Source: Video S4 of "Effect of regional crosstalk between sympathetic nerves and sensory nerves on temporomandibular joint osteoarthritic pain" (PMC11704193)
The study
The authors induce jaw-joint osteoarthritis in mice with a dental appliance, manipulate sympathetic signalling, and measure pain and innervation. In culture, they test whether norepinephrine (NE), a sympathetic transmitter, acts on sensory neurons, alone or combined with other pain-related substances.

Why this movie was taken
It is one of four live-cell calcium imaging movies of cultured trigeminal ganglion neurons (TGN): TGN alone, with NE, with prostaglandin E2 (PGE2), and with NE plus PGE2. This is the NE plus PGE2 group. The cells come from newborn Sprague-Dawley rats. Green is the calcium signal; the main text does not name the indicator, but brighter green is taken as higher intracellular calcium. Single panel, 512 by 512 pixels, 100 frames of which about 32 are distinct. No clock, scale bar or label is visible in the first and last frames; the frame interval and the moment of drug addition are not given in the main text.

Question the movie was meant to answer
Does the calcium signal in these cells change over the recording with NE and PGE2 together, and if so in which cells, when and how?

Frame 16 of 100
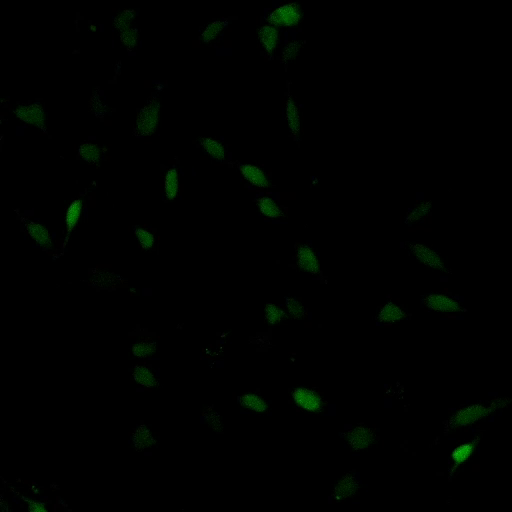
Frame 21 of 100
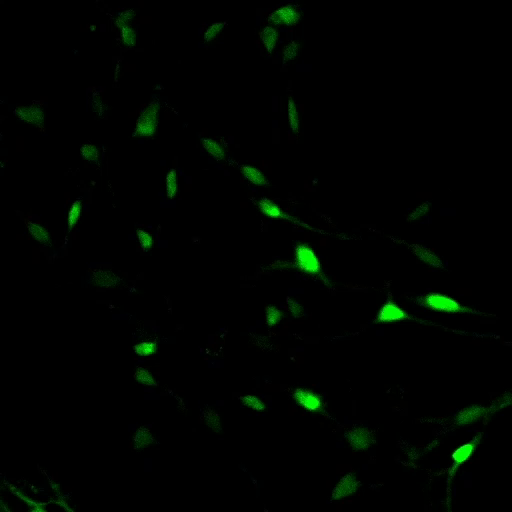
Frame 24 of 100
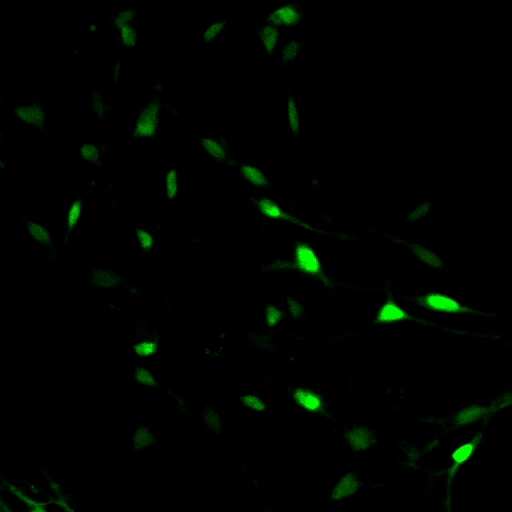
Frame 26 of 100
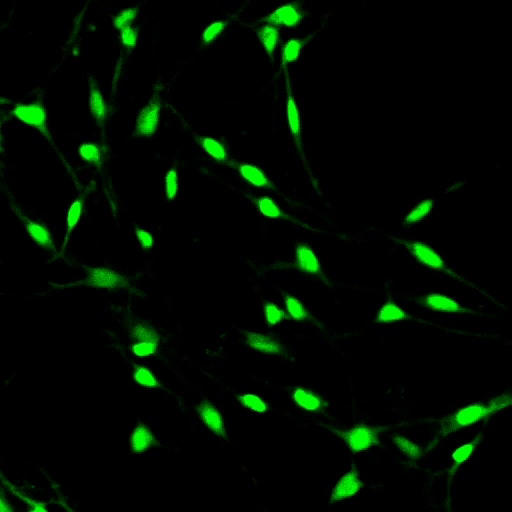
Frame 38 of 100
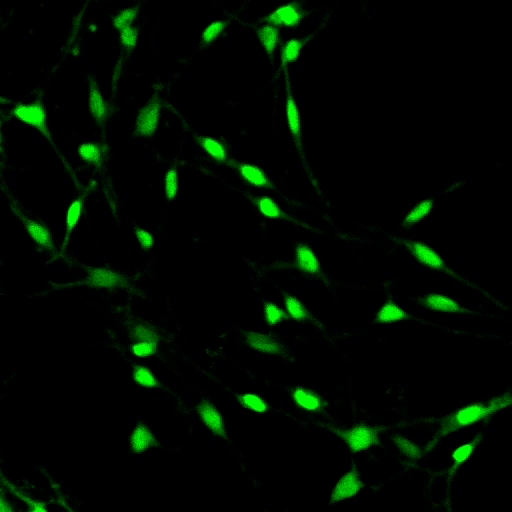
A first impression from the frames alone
Calcium may enter the soma from the process end. Frames: at the first response exposure both somata are brighter at one end, having looked even at rest, and in both it is the end facing the culture to the lower right. In the row cell a lit process leaves from that end. By frame 26 both somata are filled. Inference: the signal may start in a process or at its root and spread into the soma, as it would if receptors or entry channels sit on processes. Established knowledge: calcium waves can cross a soma within seconds, so catching two part-way is plausible. An off-centre nucleus that brightens first, or uneven dye, are alternatives.

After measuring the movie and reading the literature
Calcium rise crosses a few cells from one end
In one image taken as cultured trigeminal ganglion cells began to respond to noradrenaline plus prostaglandin E2, 5 of 24 responding cells were clearly brighter at one end of the cell body, and in one of them the process at that end was already fully lit while the opposite process was dark.

The question is whether calcium enters these cell bodies from the end that bears a process. The decisive tests, faster imaging, a nuclear dye and local application, cannot be run on this file. It holds 20 exposures, each shown five times, and the finding rests on one, frames 21-25.

In that exposure the asymmetry is real but limited to a minority. Of 24 cells that had risen at least 1.5-fold, 5 have an end-to-end contrast change above the largest value among 27 NE cells (0.20); 19 do not. The lowest cell of the row goes from -0.01 at rest to 0.45 and back to 0.02; the oval cell reaches 0.28, reduced by clipping. Both are even at rest and late, which argues against fixed dye patches.

The strongest evidence is outside the soma, in one cell. The row cell's process at the bright end already has its frame-26 brightness (28.8 against 26.4), while the opposite process is dark (5.0 against 44.0) and the far half of the soma is near rest. The oval cell is compatible. One of the five, y118/x148, is contrary: it is bright at the end away from its visible process.

The main artefact is an addition-time disturbance. In all three treated movies cells look 15-22% smaller in exactly this exposure; untreated cells do not. Cells that had not clearly responded reach 0.20 with NE, 0.22 in this movie and 0.29 with PGE2. The row cell is well above these, the oval hardly. Scan skew fails because gradients point in several directions.

By eye, the 20S panel of Fig. 12 is an intermediate exposure absent from the movie. The named cells are filled and three others look brighter at their upper-left ends, so there is no common direction. One of these had early signal along its upper-left process (7.3, from 1.0), but its soma at frame 21 was not brighter at that end and a neighbour's neurite may contribute. Another had a nearly dark upper-left process at frame 21 (1.2).

So a gradient within a few cells is seen; origin in the process is untested and about 35% likely. A wave from the soma pole would also light the adjoining process, and Fluo-4 cannot tell entry from release. PGE2 gave no clean repeat and its strong responders were even at onset. The paper reports whole-cell increases. Noradrenaline-linked spread from processes to soma is known in astrocytes; only the setting is new. Cell identity is open, since satellite glia become fusiform in such cultures.

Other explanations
1. Focus or shape disturbance at addition (about 15% as main cause for the row cell, about 30% for the weaker cells). For: all three treated movies shrink at f21; non-responders reach 0.20 (NE), 0.22 (main) and 0.29 (PGE2). Against: row 0.45, y118/x148 0.37 and y348/x142 0.70 exceed all three; the two row-cell processes differ. The oval at 0.30 (clipped) is close to the limit.

2. Nucleus brightening first or uneven dye (about 10%). For: the patch is compact and rounded. Against: no off-centre patch at rest or late in the two named cells (contrast within 0.04); does not explain one lit and one dark process. No nuclear stain, so not excluded.

3. Raster-scan time skew (under 3%). Directions differ and the oval's gradient runs along the scan lines.

4. Surface-to-volume effect (established knowledge; about 35%, compatible with a real gradient). Thin processes rise faster for the same flux. Does not explain the dark opposite process in the row cell.

5. Overlapping second cell (under 5% for named cells; y348/x142 abuts another cell).

6. Soma-pole origin lighting the adjacent process (about 30%). Not separable with one exposure.

7. Drug-front or neighbour-to-neighbour spread (about 15%). Response correlates weakly with y (rho 0.39, p 0.027), not significantly with x (0.28, p 0.12). Opposite-facing ends argue against one front, not against spread between neighbours.

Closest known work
NEAREST OPENED: PMC11089000 (matching passages): mouse hippocampal astrocytes in vivo; calcium on average travels from distal processes to soma over seconds, reproduced by locus coeruleus activation and reduced by alpha1 block; some somata show no such delay. Same: process-before-soma order linked to noradrenaline. Differs: astrocytes, many events, delay maps. LEFT AS NEW: only the setting, trigeminal ganglion culture with NE plus PGE2, with one clear cell.

PMC8021869 (opened at matching passages): NE raises calcium in olfactory-bulb astrocytes by store release then store-operated entry; soma regions measured. Supports release as an alternative to entry.

PMC8946888 (opened at matching passages): in trigeminal cultures satellite glia become fusiform by 24-48 h, so spindle-shaped cells here may be glia.

Not opened, search openings only: PMC4583387 (calcium along porcine DRG neurites), PMC10709653 (NE and OPC process calcium), PMC11720743 (NE calcium at soma and processes of VTA astrocytes).

No trigeminal example with NE plus PGE2 was found in 8 searches.

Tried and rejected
Raster-scan skew: rejected by directions. Lateral shift: at most 0.25 px. Encoder noise: five repeats agree. Focus or shape change at f21: real in all treated movies; insufficient for the row cell, not excluded for weak cells. A plane-fit gradient normalised by mean also gave large values in non-responders (for example 1.58 at y213/x73 against 1.54 in the row cell) and in drifting untreated cells; it depends on outline, so tercile contrast and process measurements were used, but this is a measurement against. Untreated cells drift to contrast 0.38 late in their movie, so the measure is sensitive to slow movement; at f21 they reach only 0.16. First crops in a check of the two named cells were mis-centred and not used. A common lower-right direction: rejected by y118/x148 and by Fig. 12.

